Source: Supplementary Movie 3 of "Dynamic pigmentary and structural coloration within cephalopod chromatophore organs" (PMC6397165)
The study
The authors examine the optics and composition of chromatophores in the squid Doryteuthis pealeii. A chromatophore is a pigment-filled cell (yellow, red or brown) wrapped in sheath cells and pulled open into a thin disc by radial muscles. Separate reflecting cells, iridocytes, lie deeper in the skin. The authors use light microscopy of skin, proteomics, antibody labelling and modelling.

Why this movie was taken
It is part of the basic optical description of live squid skin. It shows a field of yellow chromatophores lying just above brown ones, with white mantle muscle below. There is no stain or fluorescent marker; the colours are those seen under the microscope. Light comes from a light pipe whose angle changes during the movie by an uncalibrated amount. Single view, no panels. No clock or scale bar is visible in the frames supplied; frame interval and scale are not given, and the cause of any chromatophore movement is not stated.

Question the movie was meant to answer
What does the light coming from the skin look like as the illumination angle changes, and how does its appearance relate, if at all, to the position, shape and movement of the chromatophores?

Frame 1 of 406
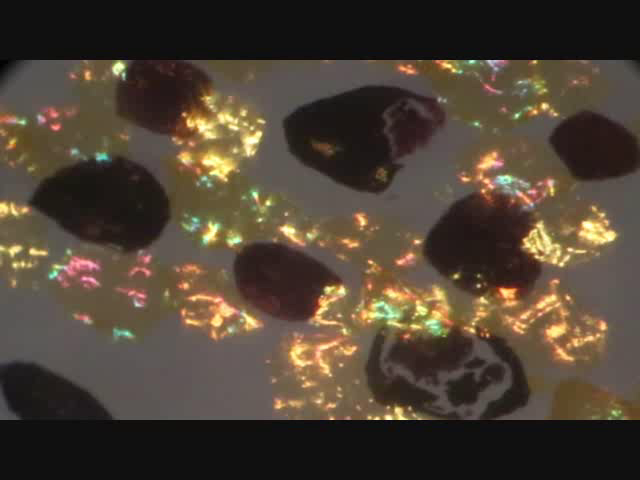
Squid skin makes colour in two ways: pigment absorbs light, while ordered layers of high- and low-index material reflect it by interference. Each chromatophore is a pigment-filled cell in a folded sheath. Radial muscles under motor-neuron control stretch it into a thin disc, and elastic recoil closes it when they relax. Interference colour depends on viewing geometry and pigment colour mostly does not, so moving the light should separate the two. Following the glitter as chromatophores change shape would then test whether it belongs to them or to the deeper iridocytes.

At the start, the yellow chromatophores are spread into thin, translucent, overlapping sheets. The brown cells beneath form dense discs or ovals that absorb most of the light. Two brown cells have pigment-free gaps that expose pale tissue, so their granules are unevenly distributed, perhaps through damage or over-stretching.

Small folded or streak-like reflectors glint in several hues, even within one yellow cell, as expected of structural colour with varied tilt or layer spacing. They cluster within the yellow cells and are nearly absent from the bare skin between. Some shine in front of brown pigment, which would block light from below, so their source probably lies at the yellow layer, perhaps in its sheath cells. One still frame cannot show whether they move with those cells.

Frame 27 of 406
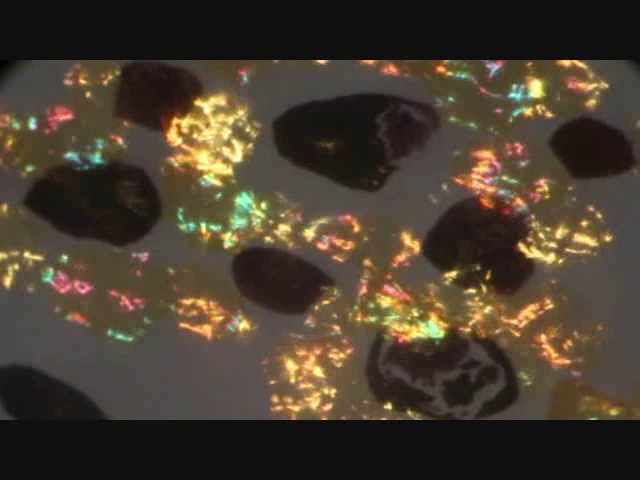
The reflectors respond to a change in geometry while the pigment cells stay close to their starting size. For most of this interval the glitter is steady apart from small shifts of the whole field; then, over the last few frames, it rearranges across many yellow cells at once. The yellow cell beside the upper-left brown one fills with gold glints, and a neighbouring yellow cell gains a broad green patch. The folded bright edge by the central brown oval fades.

The left oval and the upper gap-bearing cell do swell together by about a tenth midway, a small shared pulse of muscle activity, but they peak near frame 16 and are already easing when the glitter changes. Muscle-driven expansion is therefore unlikely to be the main cause. The bare tissue also dims, so the light pipe probably moved, bringing differently tilted reflectors into the angle that sends light to the lens. Slight tilting of the cells could add to this.

New glints still arise mainly within yellow cell areas, with little in the bare skin between. That supports reflectors in or around the yellow chromatophores, but without clear shape change in them it does not yet test whether the two move together.

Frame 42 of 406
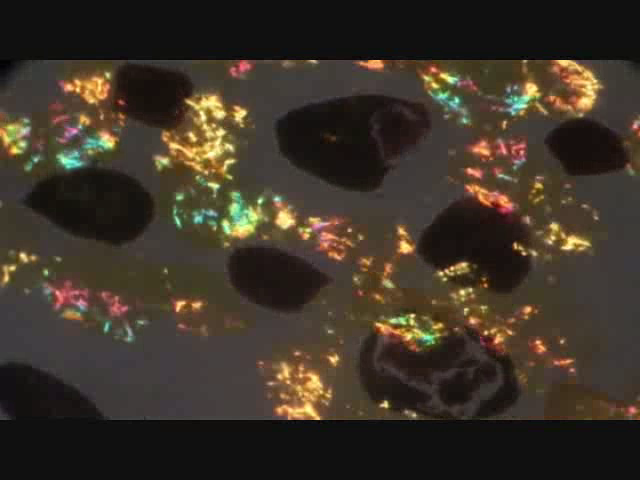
The skin's reflectors are being selected patch by patch while the pigment cells relax slightly. The yellow cell above the left brown oval lights up with blue-green, pink and gold glints, mostly midway through the interval. The gold cell beside it thins to a sparser network, and yellow cells around the central and right brown cells lose many glints. Gains and losses occurring together suggest a changed light angle, since simple dimming would weaken them all.

Many surviving patches keep their hue, so each probably has its own layer spacing, with tilt deciding whether it reaches the lens.

Several brown cells now look slightly smaller and smoother. In the large upper one the pale gap narrows and its notch shrinks, as expected if radial muscles eased and pigment closed up, making permanent pigment loss there less likely; slight tilting or refocusing could contribute. Yellow outlines barely change, so co-movement remains untested, but glints still cross in front of the right brown cell, again placing them above its pigment.

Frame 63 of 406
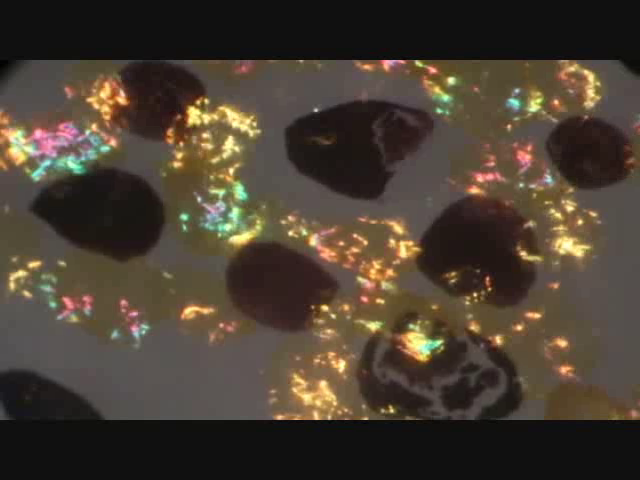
Several brown chromatophores now expand, in two groups rather than each alone. The central and right cells open together first, from about frame 43 to 55, the central one by more than half and the right by about a third; the central oval rounds off its pointed end and turns a lighter red-brown as its pigment spreads into a thinner layer. The upper-left and far-right cells follow together only after frame 57, while the left oval widens in both steps. Shared timing within a group fits motor neurons that each serve several chromatophores, as reported in cuttlefish (PMC13345625). By the end the central oval is already easing.

The glitter follows a different course. The yellow cell above the left brown one gradually gains a pink band beside its green, while its gold neighbour thins and then partly relights along its edges. The pale tissue dims briefly and then brightens beyond its earlier level, so light angle probably still contributes, and here hue shifts as well as brightness. The first group opens as the light dips and returns, and whether light itself prompted it cannot be told.

Reflectors stay mostly within the yellow areas rather than spreading with the brown cells. Orange glints at the upper-left brown cell's newly expanded edge may be reflectors above it, or light filtered by its thinned pigment. Yellow outlines change too little to test co-movement.

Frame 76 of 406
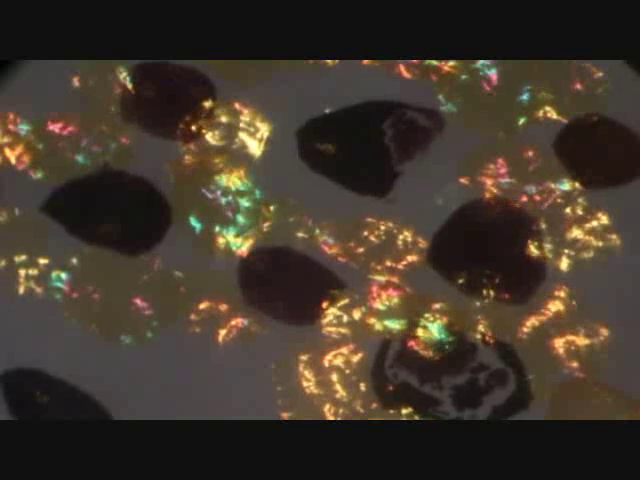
The illumination is now picking out a different set of reflectors, while only a few brown cells change shape. The yellow cell above the left brown oval steadily loses most of its pink and green glitter, while yellow cells beside the gap-bearing brown cell brighten into gold folds. Because the losing cell's neighbours barely change shape, a shifting light angle is the likelier cause, perhaps with slight skin tilt. The patch overlapping the gap-bearing cell turns from gold toward green, so geometry probably sets hue as well as brightness.

The far-right brown cell keeps expanding and becomes a more even red-brown, consistent with pigment spread thinner by radial muscles. The central and left brown ovals narrow slightly, so motor control still looks independent.

The whole skin drifts, and surviving glints keep their places relative to nearby cells. This shows they are fixed in the tissue, but shared drift cannot say whether yellow cells or deeper iridocytes carry them. Their continued confinement to yellow areas still favours the former.

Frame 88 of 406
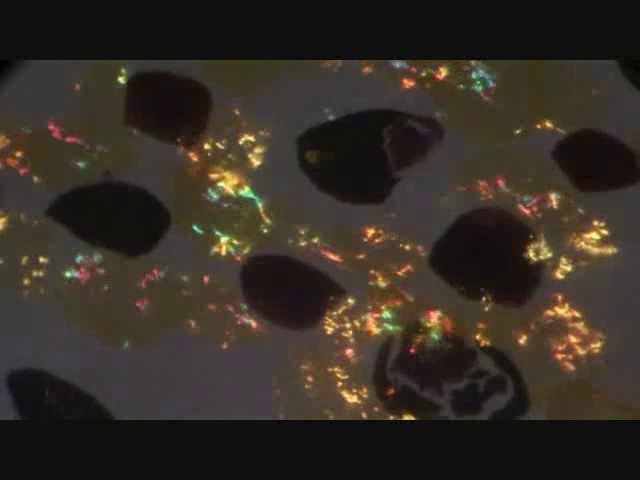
Several brown chromatophores now retract as the glitter breaks up. The left oval closes most clearly, losing about a sixth of its area steadily through the interval, and the far-right cell reverses its earlier expansion, becoming smaller and darker. The upper-left cell squares off as it slides fully into view. This fits easing radial muscles, with elastic recoil packing pigment into a thicker, more absorbing layer. In the lower gap-bearing cell, the left pale channel narrows as pigment closes up, while the upper one holds its size.

Late in the interval, gold folds in the yellow cell beside the upper-left brown one break into points, and the green patch below loses its middle while a green-to-gold streak lights along its margin. To the right of the lower gap-bearing cell, folded ribbons become a compact cluster. These gains and losses come in a few frames, unlike the gradual retraction, so a changed light angle is the likelier cause, although recoil may also tug and tilt neighbouring tissue.

Glints do not gather inward with the shrinking brown cells; they stay mainly within yellow areas, arguing against these brown cells as their source. Yellow outlines still change too little to test co-movement.

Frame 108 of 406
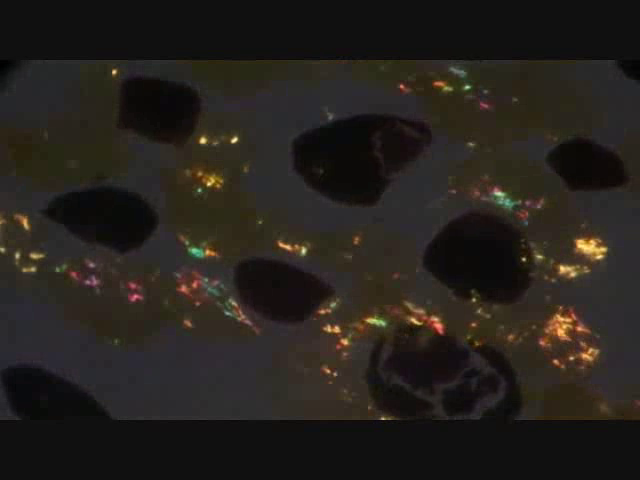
The light reaching the skin has changed again, so fewer reflectors return it to the lens, while the brown chromatophores keep retracting. Gold and green glitter in the yellow cell between the upper-left and central brown cells fades gradually. Later, as the bare tissue darkens, pink and green streaks build up along the yellow margin beside the central oval, and a green patch lights above the right brown cell. Gains in a dimming field point to reflector orientation. The streaks' alignment probably reflects folds or stacked plates near the yellow cell's edge.

The left and far-right cells lose about a quarter of their area and the central and upper-left cells somewhat less, while the right and upper gap-bearing cells shrink by only about a tenth. The spacing between cells holds, so a change of magnification cannot explain it; easing radial muscles and elastic recoil can. The darker brown tone is not independent evidence of packed pigment, because the whole field dims.

The compact gold cluster beside the lower gap-bearing cell persists, so its reflectors probably accept a wider range of angles. Yellow outlines barely move, leaving co-movement untested.

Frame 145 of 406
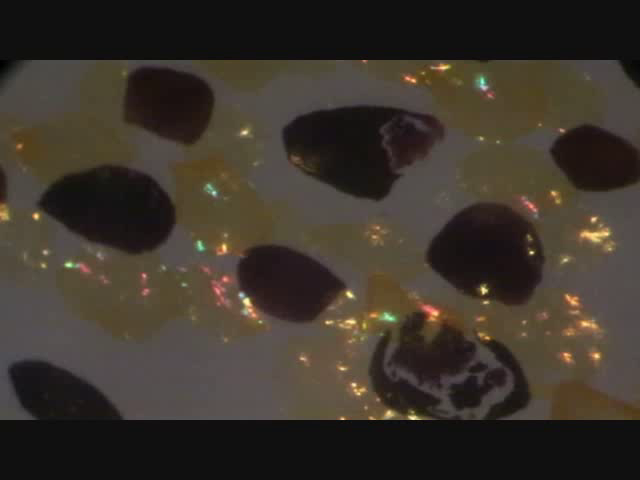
The brown chromatophores now reopen almost together in one strong burst. The central and right cells start near frame 117, and the left oval, both gap-bearing cells, the upper-left and the far-right cells follow within about six frames. All are near their widest by about frames 128 to 132, when the left oval has roughly doubled its area; every cell then eases, and the left oval gives back about a fifth by the end. So shared a burst suggests a common drive to many radial muscles. It begins at the darkest moment and runs on as light returns, so a response to light cannot be excluded. Pale channels widen in the gap-bearing cells, probably because stretch pulls uneven granule masses apart. The left oval stays dark while the others redden, so pigment thickness probably differs between cells.

Reflection follows a different course. Glitter nearly vanishes as the skin darkens and stays nearly absent through the brown expansion. By frame 141 the bare tissue is as bright as it was at frame 76, yet glitter covers less than a tenth of the area it did then. Diffusely scattering tissue recovers while angle-selective reflectors do not, so the illumination angle has probably changed. The gold cluster beside the lower gap-bearing cell breaks up, weakening my suggestion that it accepts a wide range of angles.

The yellow cells remain spread as plain absorbing sheets, so their reflection can switch off without the pigment cell closing. Their outlines barely move even as the brown cells open, which suggests separate drive, but it leaves co-movement untested.

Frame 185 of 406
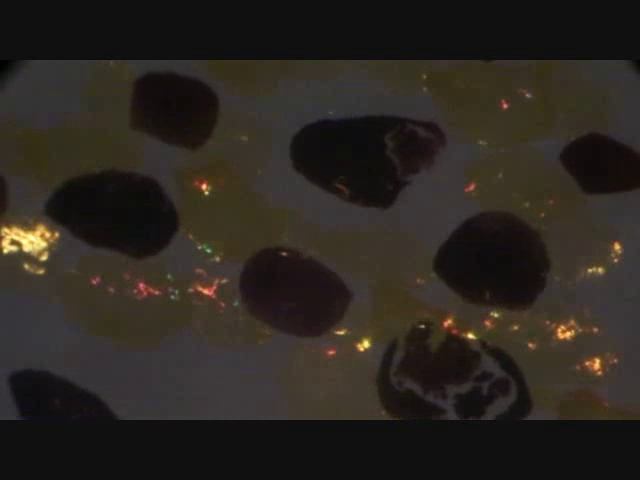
Reflectors at several sites now send back longer wavelengths as the light angle keeps changing. Glitter first strengthens, with pink streaks filling the yellow margin beside the central oval, then thins as the skin darkens. In the yellow cell above that oval, a green glint gives way to a red one at nearly the same spot, and the far upper-right glints turn similarly. Layered reflectors do this when light strikes them closer to face-on, though neighbouring reflectors could be taking over.

Against this dimming, a dense gold patch assembles beside the left oval's tip over a few frames and persists, so orientation must dominate there. It fills a spread yellow cell that was already visible there with only scattered glints. A fine gold speckle also spreads along the near end of the upper gap-bearing cell, creeps along its rim and fades. No yellow sheet overlies that dark pigment, so the brown cell's own folded sheath may reflect too.

The brown cells fall into groups. The upper-left, left, right and far-right cells expand together near frames 153 to 160 and then retract; the central oval rounds out alone from about frame 172, and the left and upper gap-bearing cells start widening again at the end. Partly shared motor drive fits this better than wholly separate control. The central expansion brings no matching burst of glitter. Yellow outlines barely change, so co-movement is still untested.

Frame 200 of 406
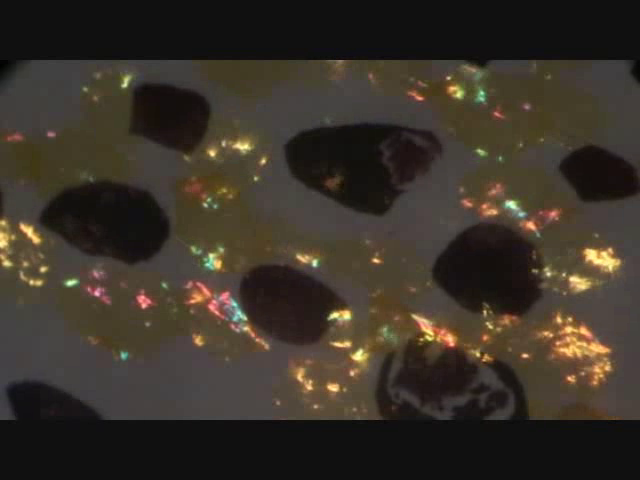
Many reflectors across the yellow cells now return light together as several brown chromatophores retract modestly. The glitter jumps partway through the interval, then keeps building: the gold cluster right of the lower gap-bearing cell becomes a folded sheet, and a faint yellow cell below the central oval fills with gold points. Bare tissue brightens only slightly, and the gold patch beside the left oval's tip breaks apart, so a new light angle explains this better than brightness alone.

Blue-green reflections join the red and pink ones beside the central oval and above the right brown cell. This partly reverses the earlier shift to longer wavelengths, as expected if light strikes some layers more obliquely.

The upper-left, central and right brown cells shrink gradually while the upper gap-bearing cell keeps its width, consistent with easing radial muscles. Earlier, brown expansion brought no burst of glitter; now glitter spreads during retraction, so brown-cell expansion does not drive it. The pale ring around the upper gap-bearing cell stays nearly free of glints, favouring a yellow-cell source, but the stable yellow outlines leave co-movement untested.

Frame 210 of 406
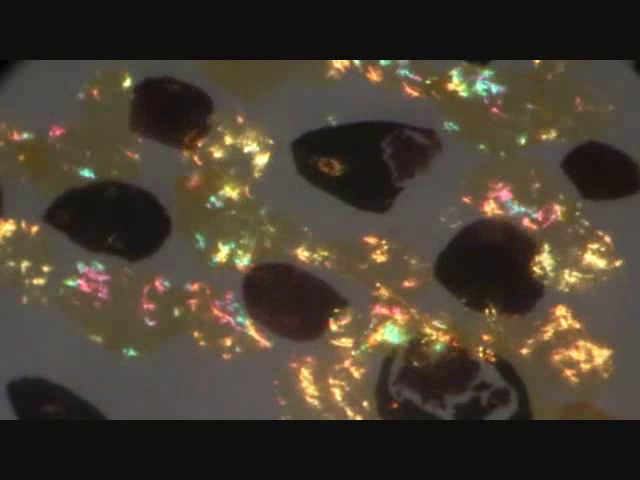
The skin's reflectors recruit steadily over this interval, while the brown chromatophores nearly hold their shape. Glitter fills the yellow cell between the upper-left and central brown ones, and a green patch grows just above the lower gap-bearing cell. The left oval and upper gap-bearing cell narrow only slightly, so muscle action can hardly account for so broad a gain. Bare tissue brightens too, but the pink-and-blue streaks beside the central oval thin and the red fold over the lower gap-bearing cell breaks up, so light angle is probably changing as well as intensity.

Within the dark pigment of the upper gap-bearing cell, a faint orange patch extends into a gold ring, as if successive facets of a curved reflector caught the light. With the gold speckle seen earlier at this cell's end, it suggests that a brown cell's folded sheath can reflect, although a small retracted chromatophore lying above could do the same. Its visibility against dense pigment makes a deeper iridocyte unlikely. Yellow outlines stay stable, leaving co-movement untested.

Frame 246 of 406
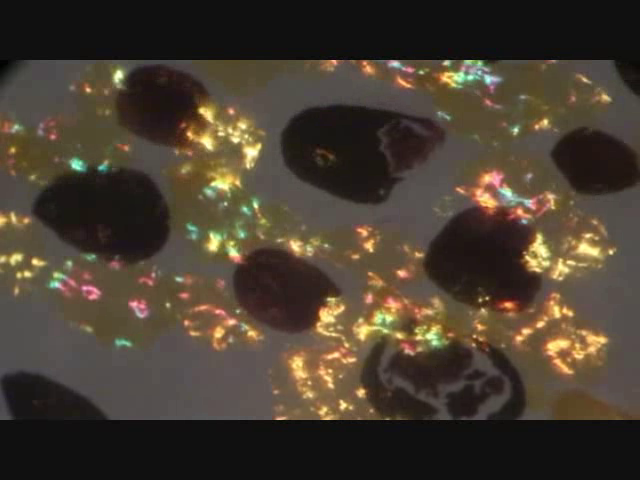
Several brown chromatophores expand again, in two shared steps, while reflectors in the yellow layer mostly hold their places. The left oval, upper-left and far-right cells swell briefly near frames 209 to 217. The left oval then shrinks by about a fifth, and the upper gap-bearing cell by less, before both abruptly reopen together from about frame 238, the left oval by about half and the gap-bearing cell by almost a third. The upper-left and right cells change little in this late step, so the two large cells probably share motor input that the others receive weakly.

The late expansion brings no field-wide burst of glitter. The left oval's margin reaches green glints that were just outside it, and they still shine at its edge, as if pigment slid beneath reflectors in a shallower layer. The ring in the upper gap-bearing cell thins rather than widening with it, weakly arguing against a stretched brown sheath.

Other changes start before that expansion, so the light angle probably contributes: pink-and-blue streaks beside the central oval become gold loops, and a red glint builds gradually along the right cell's lower edge. Yellow outlines still barely change, leaving co-movement untested.

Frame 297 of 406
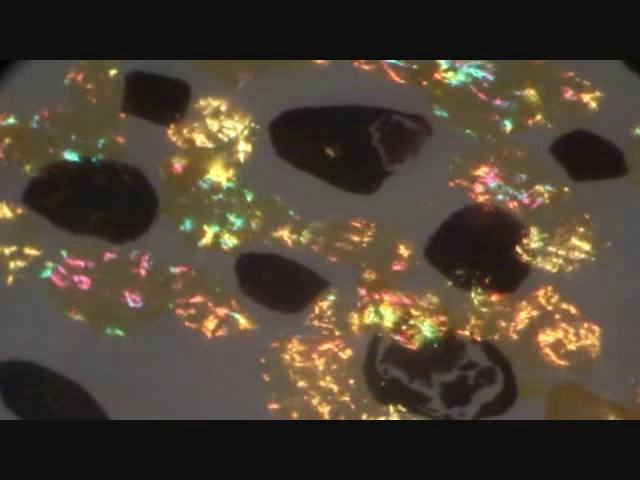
The brown chromatophores first hold wide and then retract. The left oval and upper gap-bearing cell move in step: they peak near frame 252, ease, reopen fully by about frame 268 and only then close. The upper-left and far-right cells shrink from about frame 255 and the central oval from about frame 270; the upper-left and central cells lose about a third. The upper-left cell becomes a small, squared block, the central oval regains its point, and the far-right cell becomes more angular. This fits easing radial muscles and elastic recoil; the corners probably mark muscle attachments still under some tension.

Yellow-layer reflectors do not follow the brown pigment inward. As the upper-left margin withdraws, gold glitter fills the neighbouring yellow cell, and glints beside the central oval's tip stay largely in place. Glitter also becomes denser below that oval and right of the lower gap-bearing cell, although yellow outlines barely change. A changed light angle probably contributes, while recoil may tilt nearby reflectors.

The red glint on the right cell's lower edge dwindles as that margin retracts, so thin brown pigment may have reddened it. The upper gap-bearing cell's ring becomes streaks, then a point, suggesting angle selection, although that cell also closes meanwhile. Co-movement with yellow cells remains untested.

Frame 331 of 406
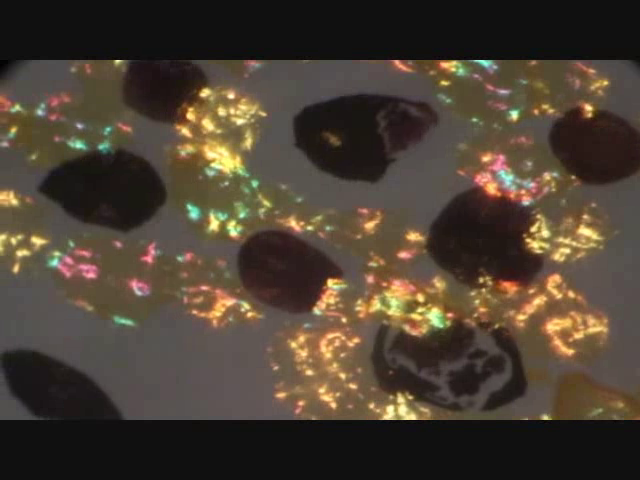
The brown chromatophores finish retracting and then reopen together late while the glitter pattern largely holds. The left oval shrinks by about a third until frame 321, then regains much of this in ten frames. The central oval begins spreading near frame 304 and rounds out; the far-right cell opens from about frame 312, mostly late, and the upper-left one after frame 321, all three reddening as pigment thins. The upper gap-bearing cell closes and recovers only slightly. Staggered starts followed by a joint step suggest motor input that is partly shared and partly separate.

Bare tissue keeps a similar brightness, so lighting probably changed little, making this a cleaner comparison. Gold, pink and green patches keep their places in the yellow layer even beside the largest expansions. The central oval's margin spreads around and behind glints that stay bright gold in front, as shallower reflectors would.

The right cell's red edge glint strengthens as its margin extends, again suggesting filtering by thin pigment, perhaps over a deeper reflector. The upper gap-bearing cell's orange spot enlarges as that cell narrows, so tilt probably controls it. Yellow outlines barely change, leaving co-movement untested.

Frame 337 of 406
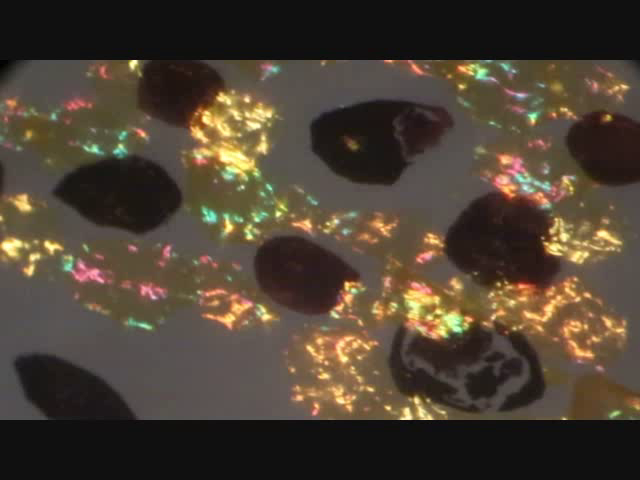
The whole skin slides as a nearly rigid sheet while the muscle activity that opened several brown chromatophores pauses. The left, central and right ovals keep almost the same size, and both gap-bearing cells keep their pigment gaps, so these radial muscles probably hold steady tension. The upper-left cell may widen slightly.

Most glitter patches travel with their neighbouring cells, including the orange spot over the upper gap-bearing cell, so the reflectors are anchored in the tissue. Shared drift cannot tell which cell type holds them.

Within that stable pattern, some facets retune gradually. Blue-green glints strengthen in the yellow area between the central and right brown cells, and the patch above the lower gap-bearing cell becomes more compact and yellow-green. A small change in light angle, or tilt as the skin moves, could explain this without muscle action. The right cell's red edge glint thins while its margin holds, so pigment filtering alone, as I suggested, does not control it.

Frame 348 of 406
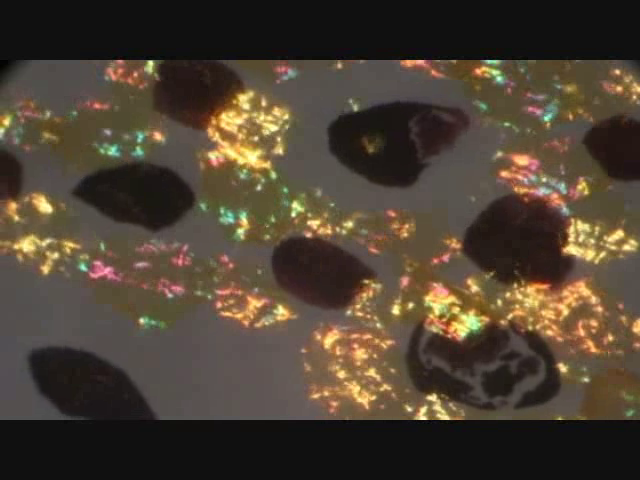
The left, central and right brown ovals retract slightly while the skin continues to slide, so some of the radial muscles that seemed to be holding tension are probably easing. The left oval loses most, gradually narrowing and flattening. Both gap-bearing cells hold their size and cell spacing barely changes, so relaxation of selected motor units fits better than a magnification change, although slight tilting remains possible.

The reflectors travel with the tissue, then retune mostly late. Orange glints between the central and right cells break into sparse points as gold glitter becomes denser below the central oval. Beside the lower gap-bearing cell, ribbons give way to finer facets. These opposite changes, with bare tissue nearly constant, suggest altered light angle or skin tilt rather than brightness.

A faint glint also appears in the pale ring outside the upper gap-bearing cell, where no spread yellow cell is evident. A deeper iridocyte or sheath fold could produce it, so yellow cells may not carry every reflector. Yellow outlines still give no clear test of co-movement.

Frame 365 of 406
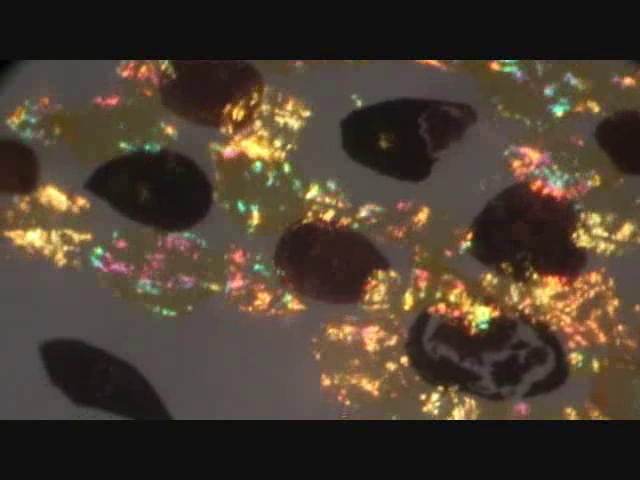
The radial muscles of several brown chromatophores contract again, reversing the retraction of the left and central ovals. The left oval keeps closing until about frame 353; then it, the central oval and the upper-left cell open together in one quick step to about frame 361 and hold, the left oval by more than a third and the central one reddening as its pigment thins. The upper gap-bearing cell hardly changes, so some motor units probably fired together while others stayed quiet.

The upper-left cell gives a layering test, with a mixed result. As its margin spreads across part of the neighbouring gold patch, the strongest glints still shine gold in front of the pigment, as reflectors above it would. About a third of the bright area in that overlap is lost, however, and what remains turns more amber, while the gold outside keeps its hue. Some reflectors may therefore lie beneath thin brown pigment, or the pigment may simply hide pale backscatter between glints. Deeper iridocytes remain unlikely for the unfiltered glints.

A faint gold glint also appears within the left oval, like the spot in the upper gap-bearing cell, perhaps from a sheath fold or small overlying chromatophore. The patch over the lower gap-bearing cell shrinks gradually, suggesting changing tilt or light angle. Yellow outlines barely change, leaving co-movement untested.

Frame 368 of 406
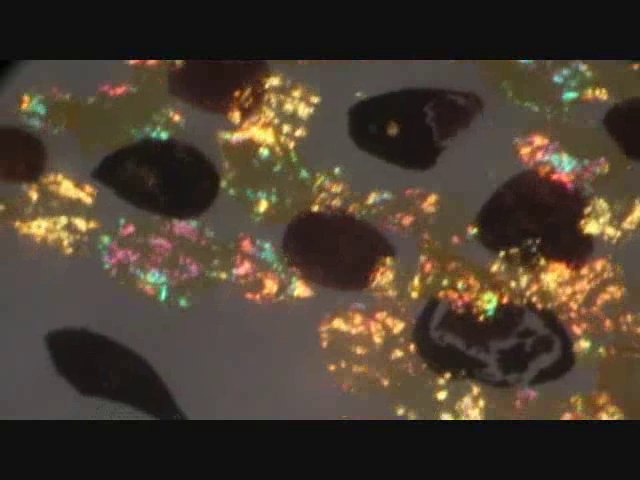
The brown chromatophores hold the sizes reached in the last expansion, so their radial muscles probably sustain a steady tension while the whole skin slides as one sheet. The left and central ovals stay open, and the lower gap-bearing cell's pale channels keep their layout.

With pigment nearly still, the reflectors retune fast. The main change is in the yellow cell beneath the left oval: pink facets spread from its upper half across most of the sheet, and a bright blue-green patch lights along its lower margin, although its outline hardly changes. Gold facets meanwhile thin in the lower part of the yellow cell beside the lower gap-bearing cell. The spot over the upper gap-bearing cell gathers into a brighter orange point, while the glint within the left oval stays faint. Gains and losses without matching shape change suggest skin tilt during the slide or a new light angle; a small focus shift may round some points.

Pale glints persist in front of the right cell's lower pigment, again favouring a shallow source. Shared drift and stable yellow outlines leave co-movement untested.

